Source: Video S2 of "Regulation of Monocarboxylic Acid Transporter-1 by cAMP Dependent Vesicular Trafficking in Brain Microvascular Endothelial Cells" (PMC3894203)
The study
The authors use RBE4 cells, a rat brain capillary endothelial line, to characterise the cytoplasmic vesicles that contain Mct1, which carries lactate and other monocarboxylates across membranes together with protons. They test whether cAMP signalling and the transporter's intracellular ends affect these vesicles.

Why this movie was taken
It follows living cells during treatment with 500 µM 8Br-cAMP, a membrane-permeant cAMP analog, present from the start of filming. Cells were transiently transfected with full-length Mct1 fused to mCherry (red), so red shows where the tagged transporter is; cells without the construct are not labelled. Single panel: red confocal planes near the base of the cells, over a grey transmitted-light image of all cells (called phase contrast in the caption, DIC in the text). The period covered is 50 min, in about 270 frames (about 11 s apart if evenly spaced). No clock or scale bar is printed; the scale is not given.

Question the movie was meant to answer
Does exposure to the cAMP analog alter the cells or the distribution and movement of labelled Mct1 over this period, and if so how?

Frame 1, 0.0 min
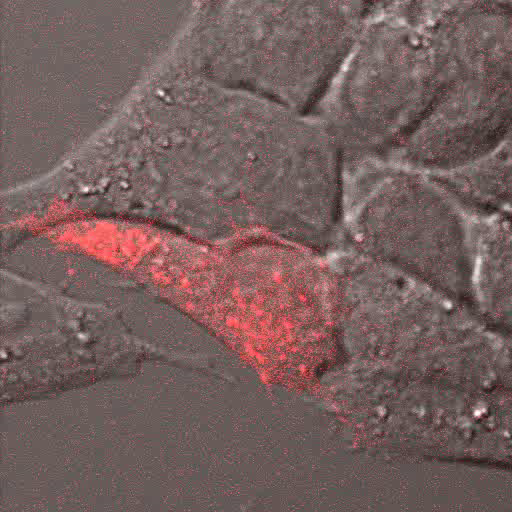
Brain capillary endothelial cells help supply the brain with fuel, and Mct1 in their plasma membrane carries lactate, ketone bodies and protons together, in whichever direction the gradients favour. How much Mct1 sits at the surface, rather than in cytoplasmic vesicles, should help set that capacity. cAMP is a plausible regulator: through PKA or Epac it alters vesicle traffic, actin and cell junctions in other endothelia, and in RBE4 cells it has been reported to send Mct1 into caveolae and early endosomes (cited in PMC13566832). Internalisation is therefore the change to look for first. The 8Br-cAMP analog bypasses receptors and adenylyl cyclase, so the experiment asks what the signal itself does.

At the start, the RBE4 cells form a closely apposed, well-spread island with free edges. One cell at the margin carries Mct1-mCherry. Its transporter is largely intracellular: a dense pool packs the tapered end, and separate puncta, probably endosomes or other carriers, scatter through the broad cell body. Fainter signal along the border with its neighbours and in thin peripheral extensions suggests some Mct1 at the plasma membrane. The dense pool could be clustered vesicles, as large ones also crowd the tapered ends of an RBE4 cell in another movie of this study, or biosynthetic or degradative compartments loaded by overexpression. The analog is already present, so this is the earliest available reference rather than an untreated baseline, and one frame cannot show vesicle movement.

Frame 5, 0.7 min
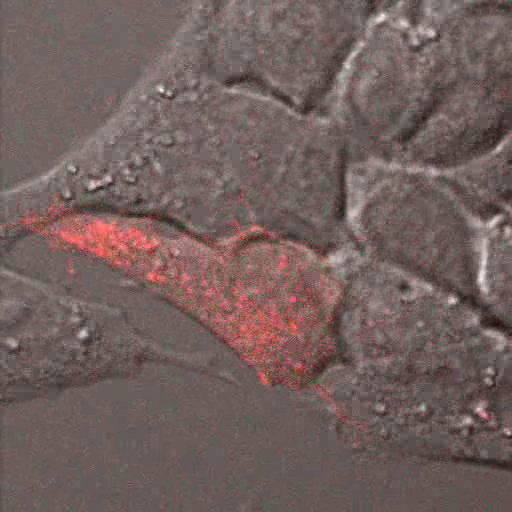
Within the first 40 seconds the cAMP analog produces no visible reorganisation: the RBE4 cells keep their outlines and contacts, and most Mct1 stays inside the labelled cell, with its dense pool still in the tapered end. Smaller Mct1 carriers seem to shift locally among one another in the broad cell body, while a few, including one toward the neighbour-facing side, stay almost in place. Such a mix would fit vesicles alternating between tethering and short microtubule- or actin-based moves, but the frames are too far apart to match most puncta or show a shared direction. Their weaker contrast now is not evidence of Mct1 loss, because brightness rises and falls between frames, probably with focus or image quality.

Fine, branched Mct1-bearing processes persist where the cell meets its neighbour and at its opposite lower corner. They are probably filopodia or retraction fibres, which strengthens the case for some transporter in the plasma membrane.

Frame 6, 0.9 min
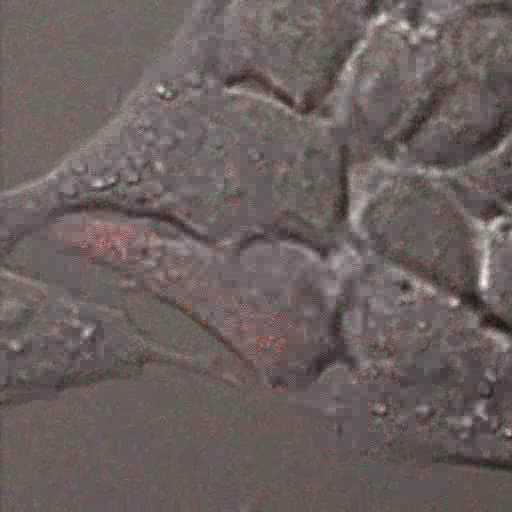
The RBE4 cells have not visibly changed in these roughly 11 seconds: the labelled cell keeps its tapered shape, free edge and neighbour contacts, with no sign of retraction or rounding. Its Mct1-mCherry signal, however, falls almost everywhere at once, in the dense pool, the scattered carriers and the fine processes. No plausible trafficking step explains that. Exocytosis would move transporter to the border, which instead dims too; degradation takes far longer; and mCherry resists acidic quenching, so entry into acidic endosomes would not hide it. A slip in focus is more likely, since the granules inside the cells also look different, with heavy image compression erasing weak puncta.

What remains lies in the tapered end and lower cell body, where Mct1 was already abundant, so its broad distribution appears retained. Whether individual vesicles moved, or surface Mct1 changed, cannot be judged here, and the dimming should not be read as a cAMP response.

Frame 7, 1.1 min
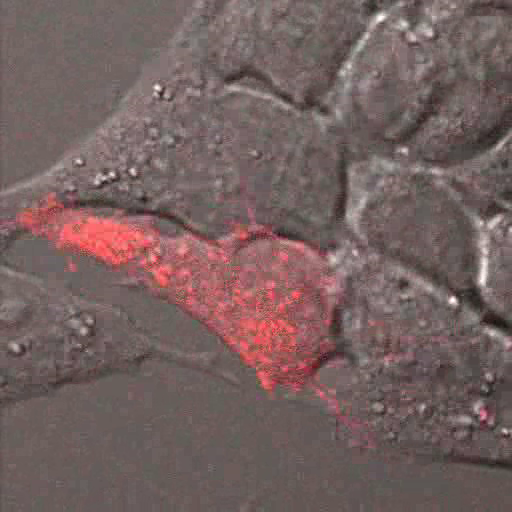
The labelled cell never lost its Mct1. Within about 11 seconds the transporter reappears in its former places: the dense pool in the tapered end, carriers crowded in the lower cell body, the neighbour-facing border and the fine processes. New synthesis, or fluorophore maturation, could not restore this so fast or in the same pattern. The granules of unlabelled cells also sharpen at the same moment, which supports the earlier reading of a focus slip, so neither the dip nor the recovery is a cAMP response.

The first contacts, however, seem to be loosening. A sliver of free space separates part of the labelled cell's arm from the upper neighbour, and the line between two unlabelled upper cells has opened into a narrow slit. Adhesion may therefore be yielding about a minute into filming, in cells with and without the construct, although sharper focus also makes such edges stand out. Cell outlines otherwise hold. Thin Mct1-bearing processes still reach from the lower corner along the adjacent cell and over the upper neighbour, consistent with transporter in their membrane. A few weak spots over the right-hand neighbour could be process tips, shed fragments or autofluorescence. Individual carriers cannot be matched across the dim frame, so their movement remains unresolved.

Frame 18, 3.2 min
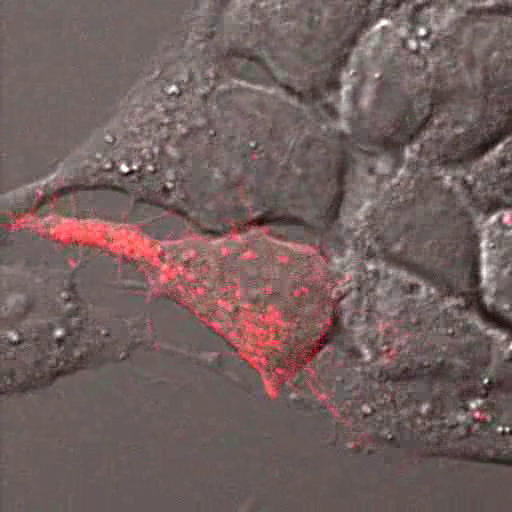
Retraction is now under way in several cells at once. The labelled cell's tapered arm narrows to a cord and draws away from the upper neighbour, widening the sliver that appeared at about 1.1 minutes. Thin Mct1-bearing strands are left spanning the gap, and others appear along the free edge and at the lower corner. Strands exposed as an edge withdraws are best read as retraction fibres, membrane still anchored to neighbour or substrate, so Mct1 in them is probably at the surface.

The cytoplasm draws in with the edge, squeezing the dense Mct1 pool into a narrower band; this need not mean vesicle transport. In the cell body, carriers stand out better against a weaker haze, perhaps from altered thickness or focus.

Unlabelled neighbours change too: the slit between two upper cells opens into a lens-shaped gap, and the lower-left cell draws back its thin margin, leaving faint fibres. Mct1 overexpression alone therefore cannot explain the response. In other cells, cAMP acting through PKA inactivates RhoA and rounds the cell body (PMC3510439); weakened stress fibres and adhesions would let residual tension pull the margins in. That fits, but without a control, disturbance at the start of filming or light stress remains possible. The right-hand contact largely holds.

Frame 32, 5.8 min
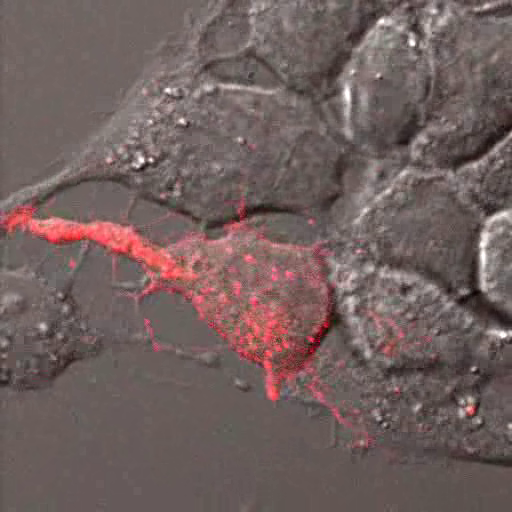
The shared retraction deepens. The labelled cell's tapered arm thins into a wavy cord, its free edge turns concave, and its lower corner shrinks to a finger-like stub as the body draws up behind it. The upper border withdraws too, widening the gap to its neighbour except at one peak, where an Mct1-bearing strand still crosses, probably a persisting adhesion. Among unlabelled cells, the lower-left cell rounds back from its thin margin, the gap between the upper cells widens, and the right-hand neighbour now pulls its lower-left margin upward, leaving a thin sheet and granules behind. A common cause fits, such as cAMP-driven loss of adhesion and stress fibres, though illumination remains possible.

Mct1 carriers stand more separately in the cell body and rearrange locally, with no clear shared drift. The lower cluster loosens somewhat, while the arm's pool stays dense. Mct1 outlines the right and upper borders more distinctly, but a rounding cell presents its membrane edge-on, so this need not mean exocytosis.

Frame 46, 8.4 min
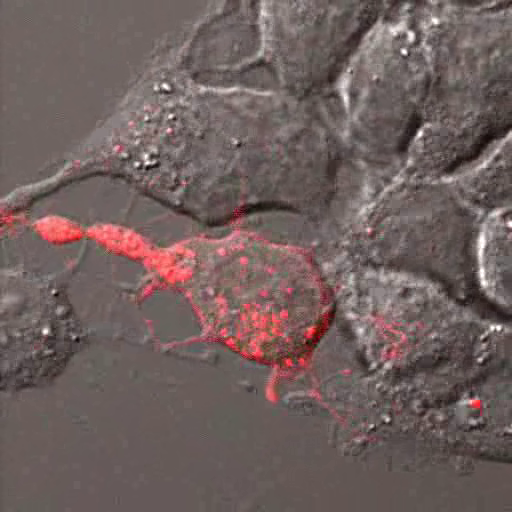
The labelled cell's arm is now pearling: the wavy cord starts to pinch at about 6 minutes, and by 8.4 minutes only a thin neck joins the outer bead to the next. The arm's far tip still holds on through fine strands. In other cells, weakening the actin cortex lets membrane tension bead a slender, anchored process this way. That fits cAMP lowering RhoA activity, although actin is not visible here. The dense Mct1 pool fills the beads, so its regrouping probably follows cytoplasm flow rather than directed transport.

The cell body rounds further, losing nearly a fifth of its spread area since 5.8 minutes and leaving the lower stub on a narrower stalk with fibres still anchored. The Mct1 haze over its middle falls by about half, exposing a clearer, probably nuclear, region, while the border line persists. A thickening cell would lift its broad lower and upper membranes away from the imaged plane and produce this; internalisation of surface Mct1 could add to it, but is not separately visible. Mct1 carriers look coarser and gather below the clear region, with bright clusters near the lower right border. Crowding, vesicle fusion or sharper focus could each explain this; the clusters do not demonstrate exocytosis. The persistent branched signal over the right neighbour looks more like fine processes than random spots.

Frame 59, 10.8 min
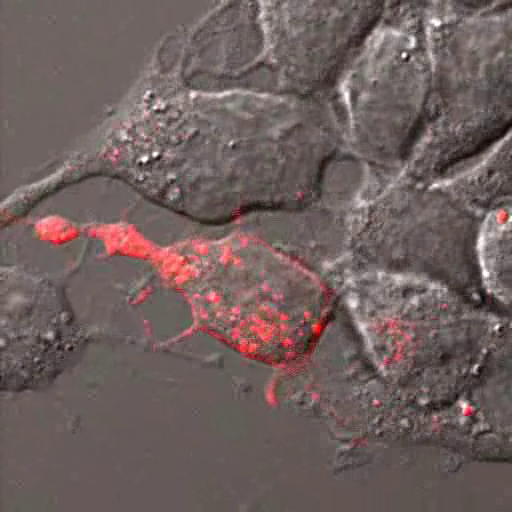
Retraction now opens a second contact between unlabelled cells: from about 9.7 minutes the upper neighbour's right margin pulls in, and a smooth, rounded space, probably an intercellular gap, opens beside it. This supports a shared cause over Mct1 overexpression, and loss of junctional adhesion under cAMP-lowered RhoA activity remains plausible, though light stress is not excluded.

The labelled cell changes from rounded to angular. Its upper right border straightens between the strand to the upper neighbour and the right-hand contact, as membrane does when pulled between remaining anchors. The lower stub's stalk fades to a barely visible link. A fibre below the arm keeps Mct1 mainly at its foot, yet transmitted light still shows a stalk running up to the arm, so the fibre has thinned rather than been cut. Pearling continues: the outer bead stays discrete on its thin neck, and a second constriction begins between the inner swelling and the cell body.

Mct1 carriers become more numerous where the arm meets the body, where few lay at 8.4 minutes. They may be dispersing from the dense pool, by motors or cytoplasm flow, but individual paths cannot be followed. The lower cluster persists, and the border shows no clear Mct1 gain.

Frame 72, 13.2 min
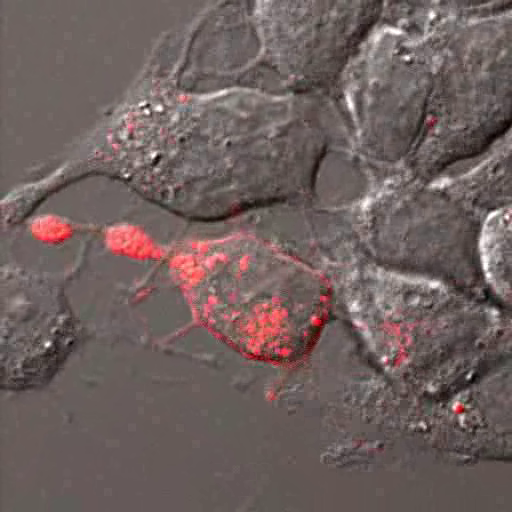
The labelled cell's arm is now breaking up into a chain. The inner swelling has rounded into a second bead, joined to the body by a narrow neck, and the link between the beads has lengthened into a thin thread. The beads move slightly apart, so the outer one is probably still anchored. Mct1 stays concentrated in the beads and is weak in the thread, as expected if cytoplasm and vesicles drain from a narrowing neck and become trapped on either side.

Adhesion keeps failing elsewhere: the right-hand contact shrinks as a gap opens there and the right neighbour's facing margin becomes a steep, straight edge, the lower stub dwindles to a small bead on a faint strand, and the space beside the upper neighbour enlarges.

Within the body, scattered Mct1 carriers thin out on the left and the lower group tightens into a rosette, perhaps by motor-driven gathering or crowding as the cell rounds. This weakens my suggestion of dispersal from the arm's pool. A bright spot near the right border barely moves, possibly a tethered carrier.

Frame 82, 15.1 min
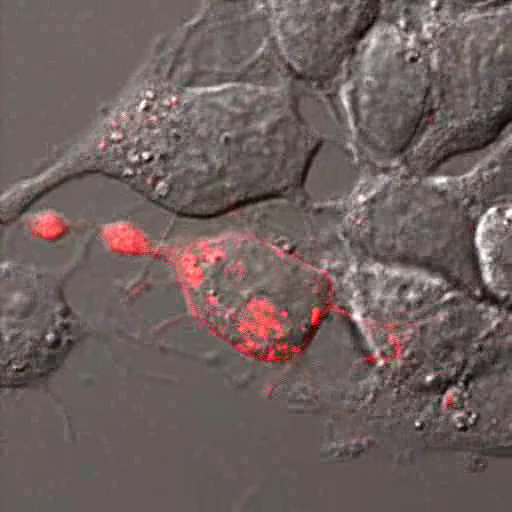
The labelled cell's right-hand contact has thinned to a tether. From about 14.5 minutes, a fine Mct1-bearing strand runs from the cell's corner across the gap towards the branched signal over the right neighbour. This favours my reading of that signal as fine processes of the labelled cell, still attached after its main edge withdrew. The strand is probably a retraction fibre with Mct1 in its membrane, although a focus change may have helped reveal it.

In the arm, both beads lose nearly a fifth of their Mct1 signal in step while the thread joining them stays faint. Two beads on such thin necks would hardly drain at the same rate, so they are more probably rounding up out of the imaged plane. The upper unlabelled neighbour's right margin also keeps withdrawing, so retraction remains shared but is slow now.

Within the body, the lower Mct1 carriers pack more closely and are harder to separate, as clustering or crowding would produce. The bright carrier near the right border lengthens along it but stays put, which fits tethering or a merging of neighbouring carriers; neither shows insertion into the plasma membrane.

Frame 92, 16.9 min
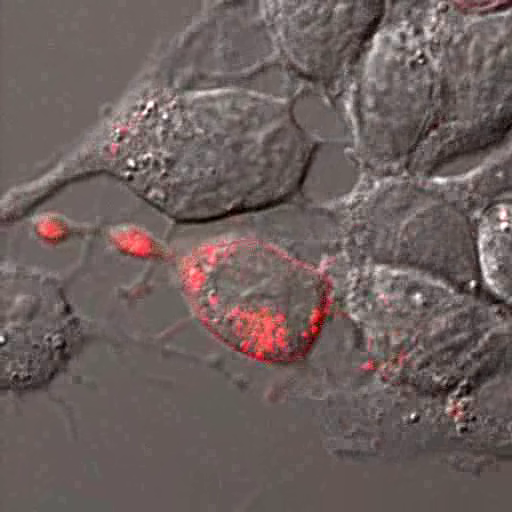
The labelled cell is rounding around a clearer, probably nuclear, region, leaving its Mct1 carriers in the surrounding cytoplasm. The faint cluster over that region fades by about 16.4 minutes, and the lower group drops and spreads sideways as its carriers separate again, so the tighter packing I described at 15.1 minutes did not persist. The elongated signal near the right border becomes a row of spots, which favours neighbouring carriers over a fusion. They could be moving along the cortex or be carried there by the rounding; neither shows insertion, and the thin border signal has not clearly strengthened.

Both arm beads dim together by more than a third, and the inner neck fades, while signal in the cell body drops more modestly. A shift of the beads out of the imaged plane fits this better than drainage. The right-hand tether largely disappears at 16.9 minutes while a short process appears above it. Because granules and signal in other cells change too, a focus shift may explain this, and detachment is not established. The upper neighbour's margin now peaks where a strand meets it, suggesting remaining adhesions bear tension.

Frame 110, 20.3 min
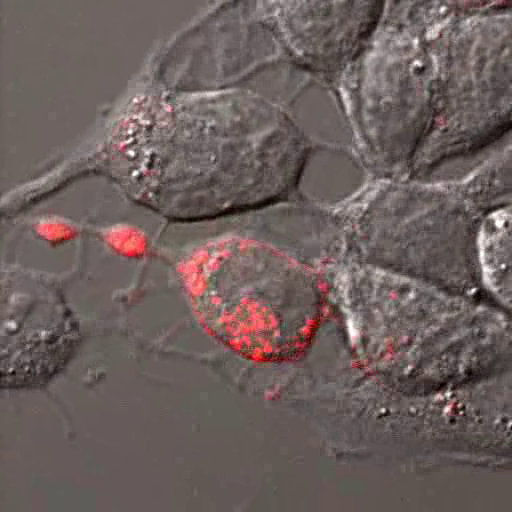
The right-hand neighbour continues to draw its facing margin in. The straight, thick edge that was plain by about 13 minutes, and less distinct at 16.9 minutes, stands out again from about 18 minutes, drawn to a point where the two cells still meet, so the right-hand attachment has not failed. The upper neighbour also rounds further, leaving a thin bridge where its right margin withdraws, and other intercellular spaces enlarge. Shared loss of spreading with a few surviving adhesions still fits lowered RhoA tension under cAMP, though light stress remains possible.

The labelled cell itself has nearly stopped losing area. Both beads regain about a third of their Mct1 signal together, so their earlier dimming was mostly a change of focus or height rather than drainage. The lower Mct1 carriers first form a compact mass, then loosen beside the nuclear region and along the right border, consistent with short local moves rather than export; border signal shows no clear gain.

Weak spots in unlabelled cells coincide with refractile granules, suggesting autofluorescence, so I was too confident that the signal over the right neighbour is all Mct1-bearing processes.

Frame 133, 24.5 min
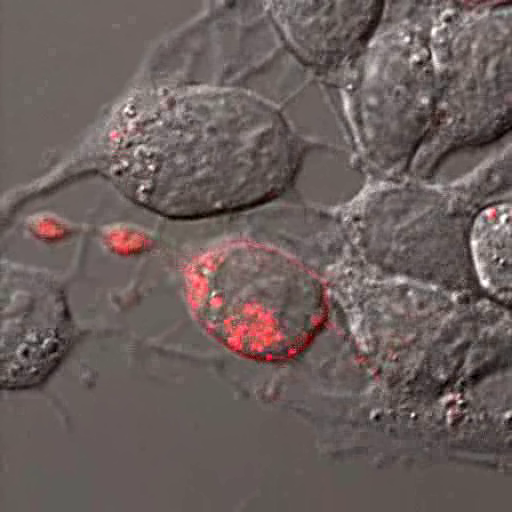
The labelled cell has largely settled into a rounded form, and the island now loses shape more slowly. Its outline smooths, but fine attachments survive: a thin Mct1-bearing strand runs from its right side to spots at the right neighbour's margin. This partly restores my reading of that signal as the labelled cell's processes. The neighbour's steep edge softens gradually from about 22 minutes; local respreading is possible, but a focus change is likelier because Mct1 structures elsewhere dim at the same time.

Mct1 carriers along the right border thin from a row of spots to a few, leaving a finer, more continuous border line, while the compact group beside the nuclear region persists. Carriers may have moved inward, left the focal plane or fused with the membrane; without a clear border gain, insertion is not shown.

Both arm beads dim together again after their recovery, which fits another small change of focus rather than drainage. The outer one shifts slightly away from the body, as if pulled by its remaining anchor.

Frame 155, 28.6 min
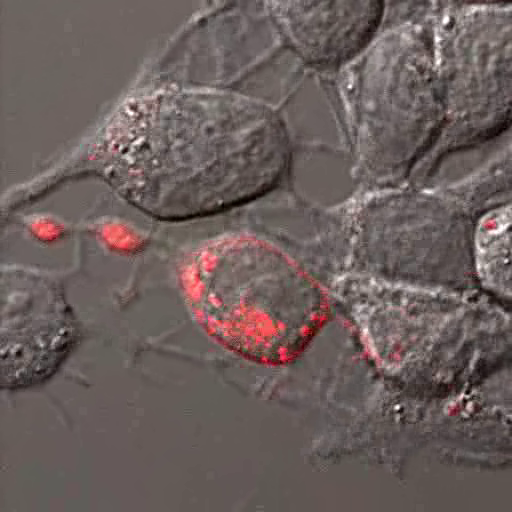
The labelled cell has stopped retracting as a whole, but its remaining attachments still reshape it. Its rounded right side becomes angular again, with a corner facing the Mct1-bearing strand to the right neighbour, as expected if that anchor bears tension. That neighbour's lower margin steepens again beside the strand, so the softening I described at 24.5 minutes did not last. The upper neighbour still rounds slowly: its bridge across the intercellular gap thins and the gap reaches the cell body, keeping the response shared.

Mct1 carriers remain mobile without an obvious net shift to the surface. From about 25 minutes, spots reappear along the right border, which makes membrane fusion a weaker explanation for their earlier thinning; local movement or a focus change is likelier. Spots on the upper border come and go, while the group beside the nuclear region persists.

The inner arm bead shifts slightly outward and its link to the body is barely visible, but severing is not established.

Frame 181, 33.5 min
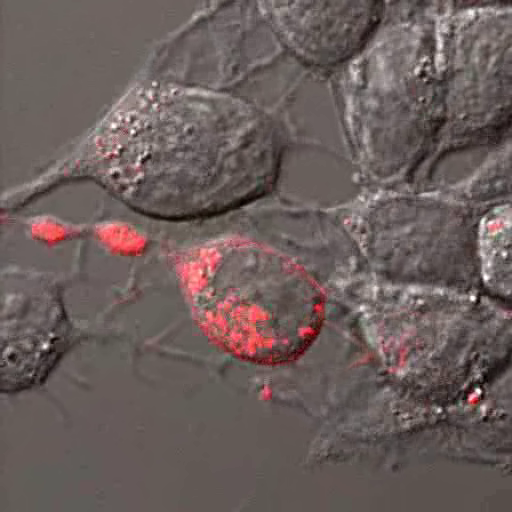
The labelled cell has nearly settled, while cells to its right keep giving up spread area. The right neighbour's margin draws back, and the cell above it pulls its near edge into a concave waist, so the response is still shared. As the neighbour withdraws, the labelled cell's strand becomes thinner and straighter, and its branched Mct1-bearing end is left exposed in the gap. That favours a fibre foot anchored to the substrate, so at least this part of the signal probably belongs to the labelled cell.

The Mct1 carriers beside the nuclear region spread from a compact mass into a looser field, and those on the right border dwindle to a few. Short local moves could do this; the border shows no lasting Mct1 gain.

Both arm beads regain over a third of their Mct1 signal in step, and their connecting thread and the old lower stub show more as well, probably because focus shifted toward the base. The beads therefore still hold a substantial pool.

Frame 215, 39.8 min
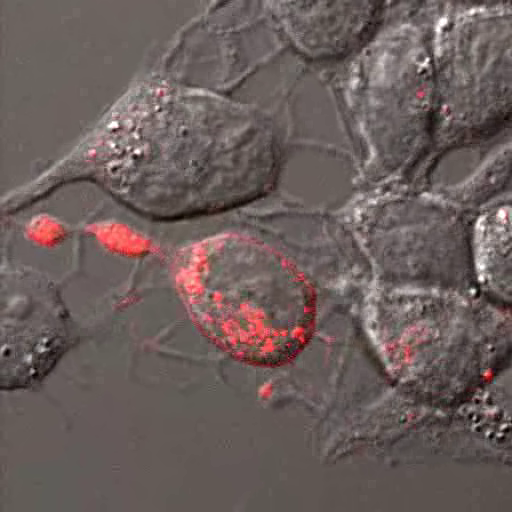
The labelled cell keeps its rounded form but loses its right-hand corner, and that side draws in slightly, as membrane does when the pull of an anchor weakens. The strand to the right neighbour and its exposed foot fade from about 36 minutes. A faint thread still crosses the gap near 38 minutes, and only short Mct1-bearing stubs are clear by 39.8 minutes. The fibre has thinned or left the focal plane; release is not established. The branched signal over that neighbour persists, so whether it belongs to the labelled cell is open again. The neighbour's margin steepens, and the thin sheet below it pulls back, so slow retraction is still shared.

The arm is not severed at the body: an Mct1-bearing neck shows clearly at 36.6 minutes, and the inner bead becomes spindle-shaped towards it, while the thread to the outer bead fades.

Mct1 carriers beside the nuclear region shift gradually towards the lower right cortex, separating from the upper group. Motor transport or cytoplasmic rearrangement could do this; border signal shows no clear gain, so insertion remains unsupported.

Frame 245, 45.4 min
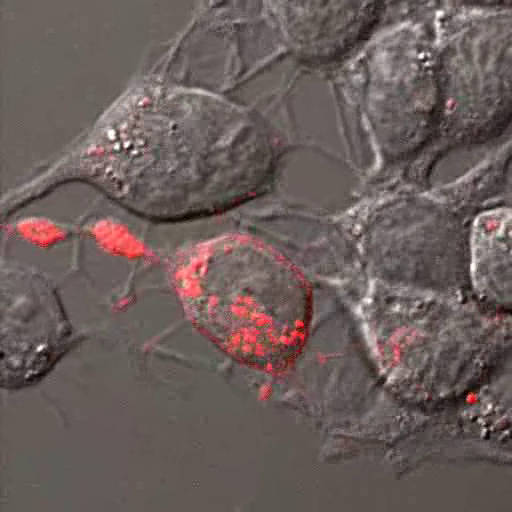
The labelled cell keeps its rounded form, but surviving attachments are pulling local points out of it. Its lower pole, smooth at 39.8 minutes, tapers from about 42.6 minutes into a faint Mct1-bearing peak toward the old lower stub, so that fibre probably still bears tension. A right-hand strand again shows clearly from 42.6 minutes, reaching toward the right neighbour; it is probably the earlier fibre returning to focus, though a new attachment is possible. A small swelling on it holds nearly the same distance from that neighbour while the cell border draws away and the link behind thins, which fits an anchored fibre more than outward transport.

The outer arm bead becomes spindle-shaped and shifts outward, with Mct1 beyond it, as if stretched by its far anchor; the inner neck persists.

Mct1 carriers loosen into smaller clusters beside the nuclear region, so the drift to the lower right cortex has not continued. Border signal shows no clear gain. Neighbours change only slightly.

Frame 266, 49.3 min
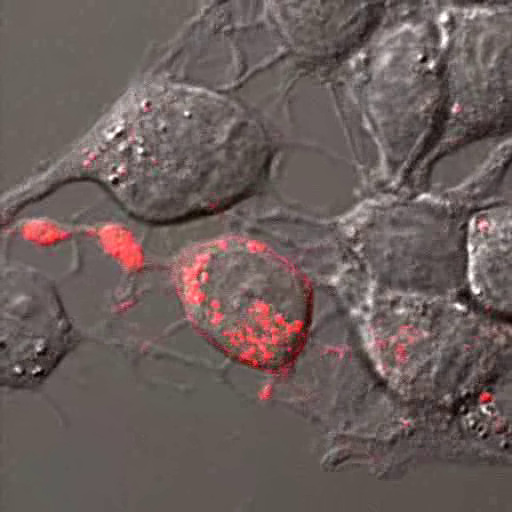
Retraction still continues among unlabelled cells at the end of filming: from about 47 minutes, the upper-right cell narrows to a downward wedge and a cleft deepens between it and the cell on its right, down to their shared strands. The labelled cell itself stays rounded. Its inner bead turns more upright and the neck to the body becomes a faint thread. Both beads sit slightly nearer the body, so the outward pull I described at 45.4 minutes has not continued.

Mct1 carriers still rearrange locally. The upper-left group separates into an arc of spots, and spots persist along the upper border from about 46 minutes, between the nuclear region and cortex. Short moves could bring them there, but the thin border signal shows no clear gain.

Over 50 minutes, then, shape loss with cytoplasmic redistribution of Mct1 is clear; a net move of Mct1 into or out of the surface is not. The shared timing fits cAMP-lowered RhoA tension, but without an untreated control, light stress remains possible.

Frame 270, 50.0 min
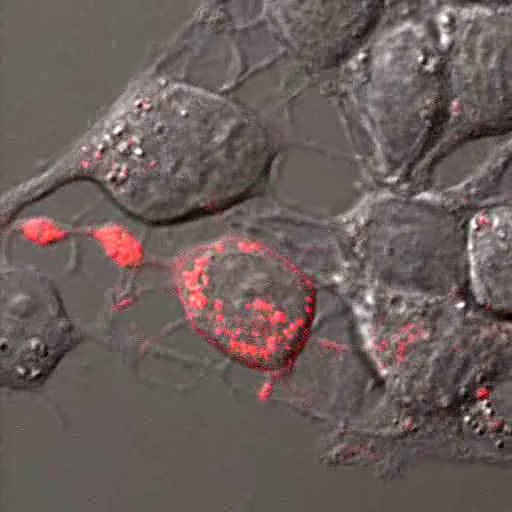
The labelled cell's Mct1 carriers are still mobile after about 50 minutes in the cAMP analog, while its shape holds over these last 45 seconds. The compact lower group opens from about 49.4 minutes: its centre empties, leaving some carriers beside the nuclear region and others in a band along the lower cortex. A few spots appear one after another along the right border and form a short row by 50.0 minutes. The upper-left arc and upper-border spots barely move, so mobile and apparently tethered carriers coexist. Short motor-driven moves would suit this pace, though a small focus change could reveal some spots. Similar rows have come and gone before, and the thin border signal does not strengthen, so insertion is still unsupported.

The inner bead tilts back slightly, and the surviving fibres hold. The unlabelled cells show no clear further retraction, consistent with slow, intermittent shape loss rather than a new phase.

